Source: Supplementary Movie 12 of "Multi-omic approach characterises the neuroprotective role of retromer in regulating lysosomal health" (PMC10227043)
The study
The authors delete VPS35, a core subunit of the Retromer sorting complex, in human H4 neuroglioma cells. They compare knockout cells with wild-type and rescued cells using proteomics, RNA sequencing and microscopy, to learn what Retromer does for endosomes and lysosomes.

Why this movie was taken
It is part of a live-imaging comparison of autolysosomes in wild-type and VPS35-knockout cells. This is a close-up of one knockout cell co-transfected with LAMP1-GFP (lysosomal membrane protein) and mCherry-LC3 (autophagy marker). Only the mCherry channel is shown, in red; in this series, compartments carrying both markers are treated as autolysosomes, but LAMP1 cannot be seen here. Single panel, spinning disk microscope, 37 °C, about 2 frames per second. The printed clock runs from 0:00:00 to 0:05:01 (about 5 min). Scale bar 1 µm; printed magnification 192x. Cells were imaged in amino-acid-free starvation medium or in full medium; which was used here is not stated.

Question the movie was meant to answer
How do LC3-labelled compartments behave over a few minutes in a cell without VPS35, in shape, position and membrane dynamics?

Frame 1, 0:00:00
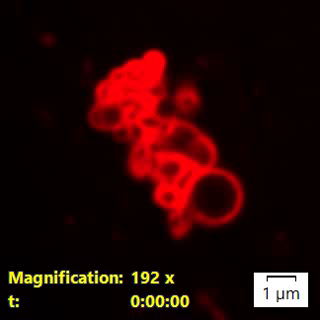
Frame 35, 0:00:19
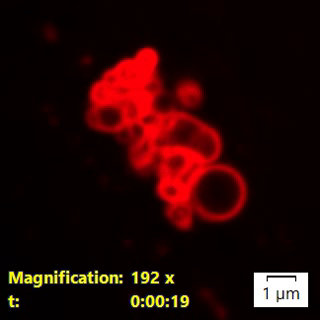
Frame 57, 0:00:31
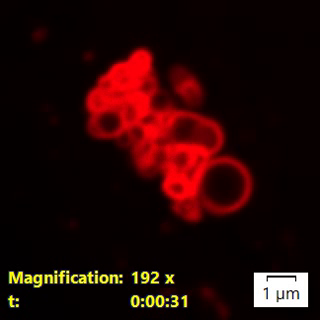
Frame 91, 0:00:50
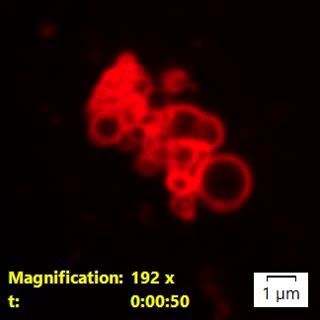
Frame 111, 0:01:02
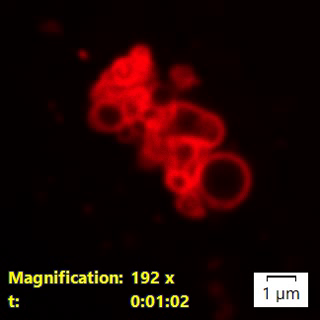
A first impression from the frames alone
LC3 stays as an even rim on a spherical vacuole about 2 µm wide for 5 min, with a nearly empty lumen. Seen: one continuous, even mCherry-LC3 rim surrounds a lumen darker than almost every neighbour, and the diameter stays within about 5%. Known: in a degrading autolysosome, outer-membrane LC3 is normally released by ATG4, and lumenal mCherry often persists because it resists acid. LC3 can also be attached directly to single membranes of stressed or swollen endolysosomes. Inference: an LC3-rich rim without lumenal mCherry fits direct conjugation to a swollen endolysosome at least as well as a mature autolysosome, so Retromer loss might trigger an LC3 stress response on lysosomes. The weak LAMP1 rim reported for the companion view is compatible with either. If this is direct conjugation, counting every LC3/LAMP1 compartment as an autolysosome would misclassify it.

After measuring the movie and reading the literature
Hollow vacuole keeps LC3 coat without Retromer
One vacuole in one cell lacking Retromer, about 1.8 µm wide, kept the autophagy marker LC3 on its rim and almost none inside for five minutes, but the paper's own normal cells also show LC3 rings, and no test here says how the LC3 got there.

The decisive tests are missing: no ATG16L1 or FIP200 mutants, no electron microscopy of this vacuole, no galectin stain, no ring counts. The one specificity check available went against the proposal. Supplementary Fig. 10 shows LC3 rings, by eye, in at least 2 of 4 wild-type conditions and 3 of 4 knockout conditions.

What is seen is one vacuole in one VPS35-knockout cell. mCherry-LC3 marks its rim in all 540 frames. The diameter is 1.75 µm, within 5% of the median in 91% of frames, with a late dip to -8%. The free rim varies by about 7% typically and 12% at worst. The lumen holds 9-13% of rim signal after background subtraction. The rim is never saturated, and between frames 241 and 481 it fades to 65% while the cluster fades to 63%, so bleaching explains the loss.

Filled compartments are recognised as filled. One wild-type body has a centre-to-maximum ratio of 0.96 against 0.125 here, although its centre was chosen in a way that favours a high value. One small satellite in the knockout cell has an LC3 core inside a LAMP1 ring, near the resolution limit. Live contrast between genotypes is therefore one body against one vacuole.

The LAMP1 movie shows a weak but real rim, too bright for bleed-through. From about frame 300 LAMP1 vesicles lie against the vacuole; fusion was not seen.

The mechanism cannot be told. Rim-only LC3 fits direct conjugation to a single membrane. It also fits an autolysosome that has cleared its contents but kept or regained outer LC3, and, with weak LAMP1, a poorly fused amphisome. The LAMP1 ring lies 20-40 nm outside the LC3 ring early on, which one shared membrane would not predict, but colour shift and neighbours could cause that. Knockout LysoIP is enriched for ATG8 proteins and also for SQSTM1 and NBR1, which fits undegraded autophagic cargo as well.

The source pictures this vacuole in Fig. 7d, marks a carrier beside it, and calls such compartments autolysosomes. The nearest paper opened, PMC11257513 and its published version, links VPS35 loss to stronger responses after added lysosome damage. What may be left as new is narrow: a single hollow, LC3-rimmed vacuole without added damage. I put direct conjugation as a response to Retromer loss at 15%, below direct conjugation from any cause (about 25%). The image is real; a Retromer-specific stress response is not shown.

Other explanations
1. Direct LC3 conjugation to a single membrane (CASM) on a swollen endolysosome, about 25%. For: rim-only LC3, LAMP1 present; GABARAPs and LC3B enriched in knockout LysoIP; V-ATPase genes raised; VPS35 loss in HeLa raises galectin-3 after LLOMe. Against: SQSTM1 and NBR1 rise too, fitting autophagic cargo build-up; weak LAMP1; rings in wild type; mechanism wholly untested.

2. Large autophagosome or amphisome with little lysosomal fusion, about 20%. For: high LC3 with low LAMP1, and LAMP1 vesicles adjacent after about frame 300. Against: a LAMP1 rim above bleed-through from the start; fusion itself not seen. Unlabelled cargo would be invisible, so a dark lumen is not proof of an empty one.

3. Over-expression, aggregation or optics as the whole cause, about 5%. Against: thin, regular, unsaturated rim; a filled wild-type body is seen as filled.

Undecided: the LAMP1 ring peaks 0.6-1.1 px (20-40 nm) outside the LC3 ring before frame 300 and about 2.7-3.6 px outside later. A shared single membrane predicts none, so this leans against rival 1 at face value, but colour shift and neighbouring LAMP1 vesicles could produce it.

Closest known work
NEAREST OPENED: PMC11257513 / PMC11706607 (passages only). VPS35 or ATG5 knockout raises galectin-3 responses to LLOMe, and CASM inducers misroute the Retromer cargo GLUT1. Same: Retromer, lysosome damage and LC3 conjugation linked. Differs: added damage, HeLa/Huh7; no spontaneous LC3-rimmed vacuole in the passages read. The passage on LC3 puncta was cut off, so a related result may be there. Left as new, at most: one LC3-rimmed hollow vacuole without added damage, mechanism unknown.

PMC10227043 (source, opened): pictures the vacuole; rim versus lumen not discussed.

PMC11361636 (opened, passages): review of CASM on endolysosomes. Same: the proposed mechanism. Differs: no VPS35 loss in the passages read.

PMC10561555, PMC9082624, PMC12128658, PMC10791558 (not opened, abstract openings): LC3 on damaged or stressed lysosomes. PMC10903469 (not opened, abstract opening): VPS35 D620N and the LRRK2 stress response.

PMC4502810 (osmotic imbalance and endolysosomal LC3): could not be opened.

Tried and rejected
- First circle tracker wandered in early frames; replaced by a ring fit.
- First satellite profile hit the search border; repeated, with some positions still at or near the border.
- LAMP1 rim as red bleed-through: rejected.
- Saturation as the cause of an even rim: rejected.
- Net LC3 loss from the rim: not seen beyond bleaching after frame 241; earlier frames cannot test it because the cluster is saturated.
- LC3/LAMP1 radius offset as a topology test: not decisive.
- Rings absent in wild type: rejected by Supplementary Fig. 10, although the one live wild-type body is filled.

